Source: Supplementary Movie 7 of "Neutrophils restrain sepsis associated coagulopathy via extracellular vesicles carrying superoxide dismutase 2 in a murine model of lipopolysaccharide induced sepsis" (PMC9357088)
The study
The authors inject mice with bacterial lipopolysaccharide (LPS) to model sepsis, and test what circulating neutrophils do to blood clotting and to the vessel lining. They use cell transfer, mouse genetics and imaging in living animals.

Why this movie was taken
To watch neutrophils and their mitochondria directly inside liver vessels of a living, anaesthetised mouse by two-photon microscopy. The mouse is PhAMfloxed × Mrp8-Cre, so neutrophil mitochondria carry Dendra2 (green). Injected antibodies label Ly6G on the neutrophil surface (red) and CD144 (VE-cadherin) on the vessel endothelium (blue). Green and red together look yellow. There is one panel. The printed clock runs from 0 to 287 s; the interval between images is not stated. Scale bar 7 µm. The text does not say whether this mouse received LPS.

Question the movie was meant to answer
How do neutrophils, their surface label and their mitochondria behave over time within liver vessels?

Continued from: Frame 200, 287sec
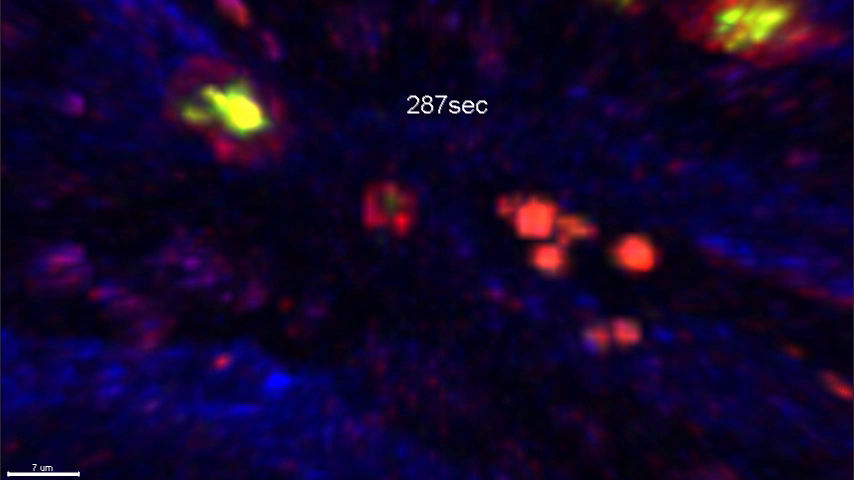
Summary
Neutrophils crawl through liver vessels by adhering to the wall, extending a front and contracting a rear, and they can leave part of that rear behind. One neutrophil, probably crawling this way, travelled about 33 µm by 229 s, at 9–20 µm/min until about 132 s and far slower than free flow. At first its Ly6G outline continued through a neck into a rear bulge about 5 µm across that held weak Dendra2. The neck was drawn into a strand (20–49 s) and almost vanished at 55–59 s. The bulge then rounded up and lagged, following until about 117 s, perhaps on a very thin tether, before it stopped.

The detached body kept its size and its Dendra2 core, drifted back about 3 µm (161–200 s), shifted to and fro (225–239 s) and hopped about 7.5 µm toward the neutrophil (253–264 s). The neutrophil paused at 132–161 s, shortened its rear, crawled on, repolarised from about 236 s and headed back, then nearly stopped and rounded up by 287 s. Several Ly6G-bright bodies stayed in place. A second neutrophil at the field edge drifted one way, then turned back.

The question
Membrane and most mitochondria travelled together in the crawling neutrophil, stretching, trailing and reorienting inside its outline (59, 108, 229 and 287 s). The movie also supports release of a Ly6G-rimmed, Dendra2-containing body from the cell's rear: a visible link is lost at 55–59 s, a dark gap grows by 78 s, and the two move independently after about 117 s. In other work, crawling neutrophils release vesicles in liver vessels (PMC10897202), and migrasomes carry a mitochondrial marker (PMC11251984).

This is one event in a thin, time-smoothed optical view. A thread too fine to see, or a second cell that was merely touching, is not excluded. Patchy CD144 and unstated LPS exposure prevent conclusions about sepsis, clotting or vessel damage.

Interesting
1. The released body is about 5 µm across, larger than typical migrasomes (up to about 3 µm, PMC10897202). It may be a very large vesicle, a torn-off uropod or an anucleate fragment. I am fairly confident that it separates, but not of its class. Fast z-stacks with a nuclear dye, a membrane reporter and a tetraspanin marker would tell these apart.

2. Only a small share of the Dendra2 signal left with the body. Mitochondria may be sorted for disposal, or simply caught in the rear as it was pulled off. Dendra2 in the core is clear; the reason is a guess. A membrane-potential dye, and perturbing Miro1 or myosin II, would test this.

3. The fixed Ly6G-bright bodies may be older neutrophil remnants, antibody taken up by Kupffer or endothelial cells, or autofluorescent granules, since they also show weak signal in the other channels. Their immobility is clear; their origin is not. Isotype-antibody and unlabelled controls, neutrophil depletion and F4/80 labelling would test it.

4. The main mitochondria and trailing spot pivot around each other as the neutrophil reverses (236–264 s). I am fairly sure of the reorientation, but not whether mitochondria follow rear contraction or help set polarity. Imaging actin or myosin alongside Dendra2 would show the order of events.

